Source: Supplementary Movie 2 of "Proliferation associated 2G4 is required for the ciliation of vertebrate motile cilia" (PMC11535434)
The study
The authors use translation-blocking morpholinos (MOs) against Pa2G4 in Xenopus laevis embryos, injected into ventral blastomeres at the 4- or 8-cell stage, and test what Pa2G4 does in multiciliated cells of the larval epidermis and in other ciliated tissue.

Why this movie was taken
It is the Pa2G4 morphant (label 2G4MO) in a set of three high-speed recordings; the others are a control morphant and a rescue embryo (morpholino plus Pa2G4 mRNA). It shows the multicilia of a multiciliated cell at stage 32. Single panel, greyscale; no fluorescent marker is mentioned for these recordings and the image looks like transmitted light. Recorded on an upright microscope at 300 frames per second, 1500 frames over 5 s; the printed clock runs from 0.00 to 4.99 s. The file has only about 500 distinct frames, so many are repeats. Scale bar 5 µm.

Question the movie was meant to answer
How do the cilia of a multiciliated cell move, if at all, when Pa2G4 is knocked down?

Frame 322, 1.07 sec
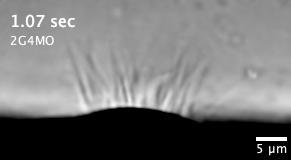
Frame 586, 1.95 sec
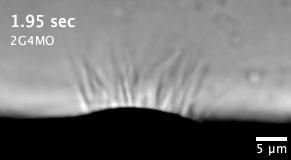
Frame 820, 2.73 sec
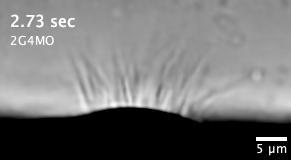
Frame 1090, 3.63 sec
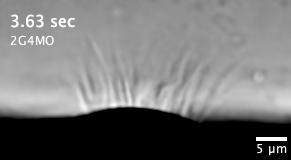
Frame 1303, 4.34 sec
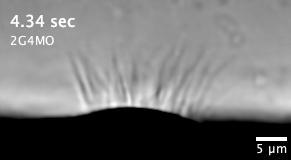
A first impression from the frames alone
The cilium stalls mainly in its raised posture, so one of its two switches may be weaker. From the event times in the notes, after its first rise this cilium stays down or untraceable only about 0.1-0.25 s each time, but its raised dwell runs from about 0.1 s to almost 2 s (about 2.73-4.68 s). The variable part of its cycle is leaving the raised state, not rising again. The inner shaft also waits after its recovery, before the next sweep. In established models a cilium alternates between opposing dynein sets, so a stall at one phase would suggest selective failure of the switch into the effective stroke (inference). The first 0.4 s, when it is not seen raised, is a possible exception.

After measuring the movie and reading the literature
Two slow cilia wait before the power stroke
In one frog skin cell lacking Pa2G4, one of two cilia that still make full strokes clearly waits a variable time in its raised position before the power stroke, and the other leans the same way, but only through a single two-second wait.

The test that would decide the proposed mechanism, comparing single-cilium dwell times in controls and in dynein-arm depletions, could not be run: control and rescue cilia overlap too densely to trace. What follows concerns one morphant cell.

A frog skin cilium alternates a straight effective stroke with a bent recovery. Most cilia here barely move, but two make full strokes, so one can ask where in the cycle they lose time.

The outermost cilium was followed by angle after removing tuft jitter. It falls straight and rises with a bend starting at the base, so raised means just before the effective stroke. Six raised intervals ran from 0.13 to 2.00 s and six lowered ones from 0.11 to 0.28 s, after an initial low period of at least 0.41 s. The reader's times are right, but one 2-s dwell carries the contrast, and it is not significant alone (p=0.16-0.37).

An inner cilium gives better evidence. In nine strokes it was away 0.10-0.14 s, but its eight raised waits ran from 0.22 to 0.89 s (Mann-Whitney p=0.0006; return times read by eye). Its strokes show the same phase. So 1 of 2 full beaters shows the asymmetry significantly and the other agrees in direction. Two further moving shafts tilt only partway and dwell in the tilted posture, so the rule does not cover the tuft.

The outer cilium's wait is not rigid: it dips about six times without completing a stroke and flutters by about 0.2 um near 37 Hz, possibly aliased. The flutter is periodic beyond chance in 2 of 6 outer holds and 1 of 7 inner holds. Some neighbours move more than half as much in this band, and one correlates at 0.54, so its origin is open.

The control tuft repeats every 0.235 s. Only 1 of 6 outer cycles and 0 of 8 inner cycles come near that, and control strokes could not be timed, so 'normal stroke plus added waiting' is unproven.

A faulty switch into the effective stroke fits; so does an ordinary rest phase lengthened by weak drive. Missing central pairs were seen by the authors in other morphant cells, not in these cilia. Gating by neighbours was not significant (p=0.11) and not excluded.

The source paper says 'slow and irregular', and its Fig. 2d already plots long baselines with brief excursions, without naming the phase. Other axonemal mutants alter recovery bending or become rotary; the switch-point model is established. What is new is only the identity of the held phase, in two cilia.

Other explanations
1. Ordinary rest phase lengthened by weak drive. For: rest phases are established knowledge; no selective lesion needed. Against: nothing measured; control dwells untraceable. Probability 0.45.
2. Selectively weaker switch into the effective stroke, perhaps from a missing central pair. For: incomplete dips; central-pair loss by TEM in other morphant cells. Against: no direct test; early >=0.41-s low period and tilted dwells in other shafts. 0.25.
3. Small numbers, or part of the down time being out of view. For: one 2-s dwell carries the outer asymmetry; the low shaft is lost at the skin edge. Against: the inner cilium's 9 strokes. 0.15.
4. Mechanical or hydrodynamic gating by neighbours. For: several outer dips and falls lie near inner strokes; both cilia change near 4.68 s. Against: circular-shift test 0.067 vs 0.112 s expected, p=0.11, not excluded. 0.15.
Flutter only: rig vibration is unlikely (no 37-Hz skin jitter), but neighbour drive (correlation up to 0.54) and side-on rotary motion are not excluded.

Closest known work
NEAREST OPENED: PMC11535434 (source): same movie, slow irregular beating, Fig. 2d kymograph with uneven dwells, missing central pair; what is left as new is only which stroke phase is held, in 2 cilia of one cell. PMC6249098 (opened, passages): switch-point review; gives the model of alternating dynein sets, no intermittent phase-specific waiting. PMC7987202 (opened, passages): Tetrahymena CCDC113/96 loss delays the recovery bend, which is still in progress when the cilium is upright for the next stroke; phase-specific, but not a variable wait. PMC6208767 (opened, passages): Fap43/44 and I1-dynein loss, reduced or incomplete strokes, some immotile or rotating. PMC8175508 (opened, passages): C1b central-pair loss gives rotatory beating. PMC7017327 (opened, passages): calcium-linked arrest of whole ciliary bands. PMC4204823 SPAG6 (abstract only): slow unsynchronised beat. From memory only, not tested: mussel gill cilia arrested at defined stroke positions; nanometre vibration of quiescent axonemes (34 found no open paper).

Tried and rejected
Ridge-state calls flicker with threshold; angle passes were used instead. Column peak detection of the inner shaft failed; a moving-ridge detector found all nine departures but also extra peaks, and returns needed reading by eye. Outer-only asymmetry: not significant. Coupling of outer to inner events: p=0.11. Flutter: significant in 2 of 6 outer and 1 of 7 inner holds. The claim that the morphant cycle reaches the control period was narrowed: 1 of 6 outer cycles (0.24 s) and 0 of 8 inner cycles (shortest 0.33 s by departures) come near 0.235 s. Single-cilium tracing in control and rescue: not possible. Searches for pausing before the effective stroke gave no direct match.

